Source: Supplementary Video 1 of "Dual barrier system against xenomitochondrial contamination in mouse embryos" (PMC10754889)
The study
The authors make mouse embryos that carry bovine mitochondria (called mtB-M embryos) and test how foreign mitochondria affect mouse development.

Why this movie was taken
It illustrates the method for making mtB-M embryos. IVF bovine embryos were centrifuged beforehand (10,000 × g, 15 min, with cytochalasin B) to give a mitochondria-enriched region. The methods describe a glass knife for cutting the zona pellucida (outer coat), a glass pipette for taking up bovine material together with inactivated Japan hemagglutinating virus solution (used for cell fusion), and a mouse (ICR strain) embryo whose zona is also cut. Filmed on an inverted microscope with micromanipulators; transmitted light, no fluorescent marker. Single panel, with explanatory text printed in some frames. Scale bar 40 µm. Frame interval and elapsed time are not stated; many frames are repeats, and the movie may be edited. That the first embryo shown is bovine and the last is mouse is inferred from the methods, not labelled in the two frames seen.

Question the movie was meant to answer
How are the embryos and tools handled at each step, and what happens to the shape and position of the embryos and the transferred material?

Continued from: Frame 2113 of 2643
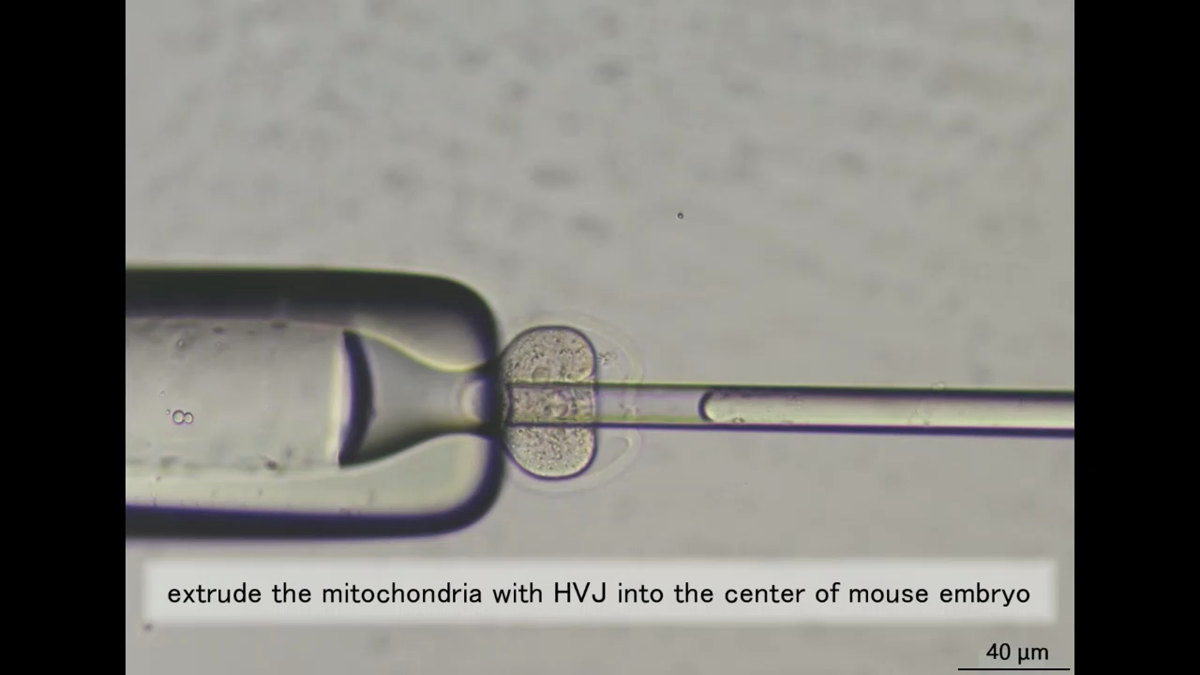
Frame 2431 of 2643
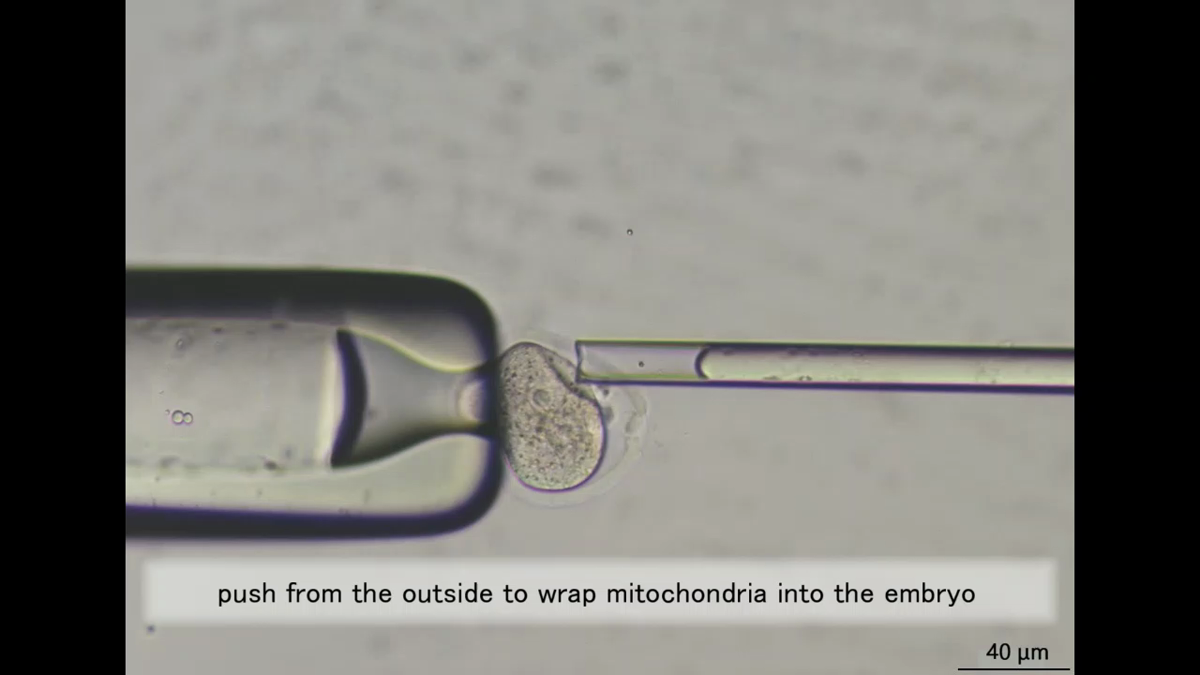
The bovine piece has been left with the mouse cell, probably inside its fold. Before withdrawal the fluid boundary advances by about the rest of the piece's length and then nearly stops, so the whole piece has probably been expelled; the withdrawn pipette holds only clear fluid and a speck. As the fold closes, a rounded granular profile about as wide as the piece appears deep along the pipette's former track, on the holding side, with a dark curved margin toward the zona opening. Nothing like it was visible before entry, so it is probably the piece or the end of the pocket that holds it. It fades from view as the cell bends. There it would be surrounded by the cell but still separated by two membranes.

The cell loses its two-lobed outline without visible leakage, strengthening the case that its membrane was folded inward rather than pierced. Where the pipette left, the zona now shows distinct cut edges.

The pipette next presses on the zona off to one side, and the cell bends into a bean shape. This probably squeezes the pocket shut, holding the piece and virus against mouse membrane so that HN can bind them and F can merge the membranes. With inactivated virus, fusion was awaited for 10–20 minutes in an oocyte study [PMC9648687] and 30–60 minutes in an earlier version of this method [PMC4586891]; none is visible here. The dent eases only slightly at the end, while the tip is still there.

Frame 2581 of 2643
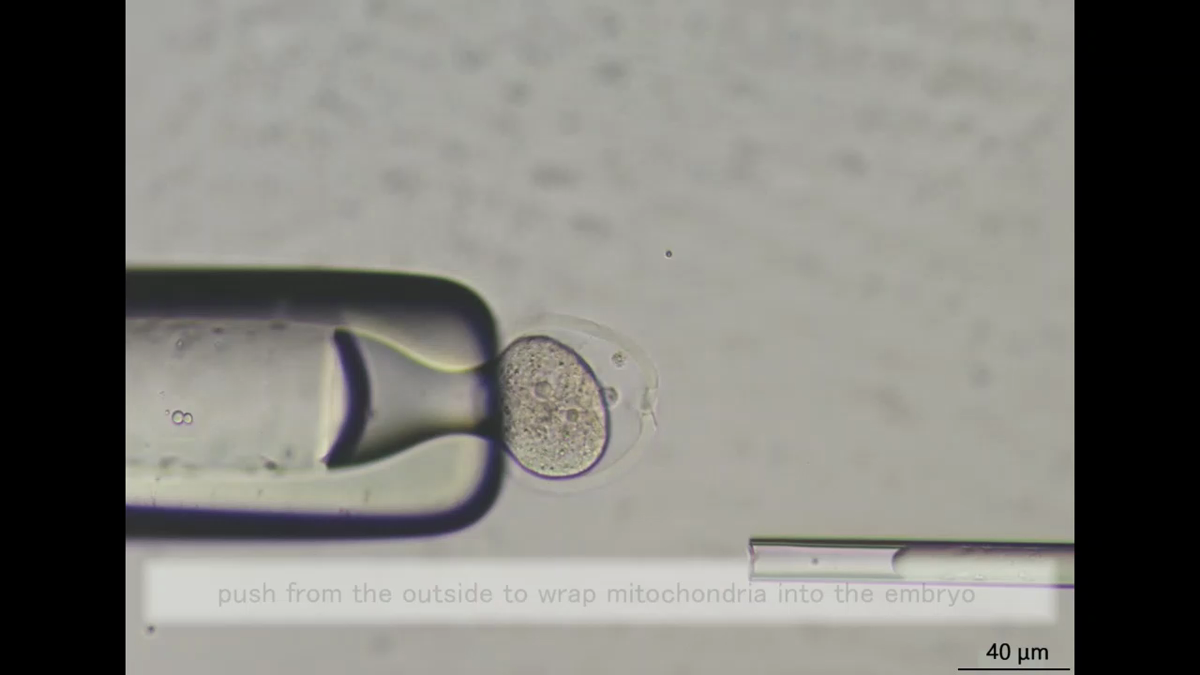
The mouse cell has closed over the probable site of the bovine piece without visible injury. The pipette first presses deeper, indenting zona and cell together; once it leaves, both spring back quickly. The cell settles into a smooth oval, somewhat more elongated than before the transfer, and then holds that shape. Unlike the donor's lasting hollow, this dent disappears, so the membrane is probably sealed. The elastic zona may help by releasing the cell, so the recoil does not prove that cortical tension is intact. An earlier version of this method cut the mouse zona in medium with cytochalasin B as well [PMC4586891], and similar doses reduce cortical actin in mouse oocytes [PMC9648687].

No sausage-shaped piece lies free in the perivitelline space, and the pipette carries only its clear fluid and speck away. This supports enclosure in the cell, though the granular profile seen in the closing fold can no longer be picked out. Two small vesicles beside the cell are probably polar body fragments, but escaped bovine material is possible.

The zona bulge in the holding pipette's mouth is gone at the end, so suction has probably been released, yet the cell stays oval. HVJ could now be joining the apposed membranes, but neither fusion nor mitochondrial mixing is shown. The two round spots in the cytoplasm seem small for whole pronuclei and could be their nucleoli or vacuoles.

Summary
Centrifugation sorts the bovine donor's cytoplasm by density: a dark, probably lipid-rich cap forms at one pole, and the authors label the opposite pole as mitochondrial (frames 43–151). The knife is threaded along the zona at that pole; cell and coat bend together until the coat drops off the blade, probably cut (475–703). The coat springs back, but the cell keeps a hollow (715–805). After an edit, a donor with a similar hollow lies beneath a slit, and suction draws out granular cytoplasm from beside that hollow, which separates without visible leakage as a rounded piece, probably sealed in membrane (883–1375). The pipette then draws in a column of HVJ solution, whose HN and F proteins are known to bind and fuse membranes (1435–1735). The pipette dents the mouse zona, passes through it and pushes the cell into two lobes, probably unpierced. The fluid and then the piece are expelled, and the fold closes around a granular profile of about the piece's width (1795–2431). Pressure on the zona probably brings the piece and mouse membrane together; the cell then recovers to a smooth oval (2431–2581). Fusion is not shown. Real durations are unknown.

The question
Largely for handling, partly for position. The donor is held and its zona worked with the knife (475–715), cytoplasm is aspirated through a proven slit (883–1345), about 1.7 piece-lengths of virus solution are taken up (1435–1693), and the load is expelled at the mouse cell before the zona is pressed from outside (1795–2581). Shape changes are also clear: the donor dents and keeps a hollow, the piece stays rounded until extrusion stretches its tail, and the mouse cell folds, bends and recovers to a slightly longer oval than before. The piece's final position is less certain. The fluid boundary advances by the piece's full length, and a granular profile appears briefly in the closing fold; both support enclosure, but the profile is soon lost among mouse granules. The opening in the mouse zona is visible, but its cutting is not. Mitochondrial identity, fusion and later development are not shown either. The scale bar makes both species' embryos too small, so sizes are best read as ratios.

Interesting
First, a sharp hollow stays in the donor after the knife leaves (715–805), and a similar one lies under the slit before sampling (883), closing under pressure and reopening when the pipette enters. The mouse cell instead loses its dent soon after pressing (2581). A simple contrast of treated and untreated cortex may not explain this, because an earlier version of the method exposed mouse embryos to cytochalasin B too [PMC4586891]. Species, stratified cytoplasm and tool shape are alternatives. Confidence is moderate for the difference and low for the cause. Indenting treated and untreated embryos of both species, with an actin and membrane label, would test it.

Second, the donor's layers stay distinct despite tilting and bending (475–805), yet dark material is more graded after the edit (883). Sorted cytoplasm may resist mixing briefly and then disperse, or this is another embryo. Confidence in dispersal is low. Continuous imaging with lipid and mitochondrial dyes would decide.

Third, the piece is roughly 6–8% of the mouse cell's volume, treated as a cylinder, so fusion could add appreciable cytoplasm besides mitochondria. In earlier work, such embryos carried 8.3% bovine mitochondrial DNA at the blastocyst stage and failed to implant, while mouse-to-mouse transfers developed [PMC4586891]. The similar percentages need not match, since enrichment and later replication both change the ratio. Confidence is moderate for size and low for dose here. Bovine mtDNA counts at transfer, labelled donor mitochondria and mitochondria-poor cytoplasm as a control would separate the effects.

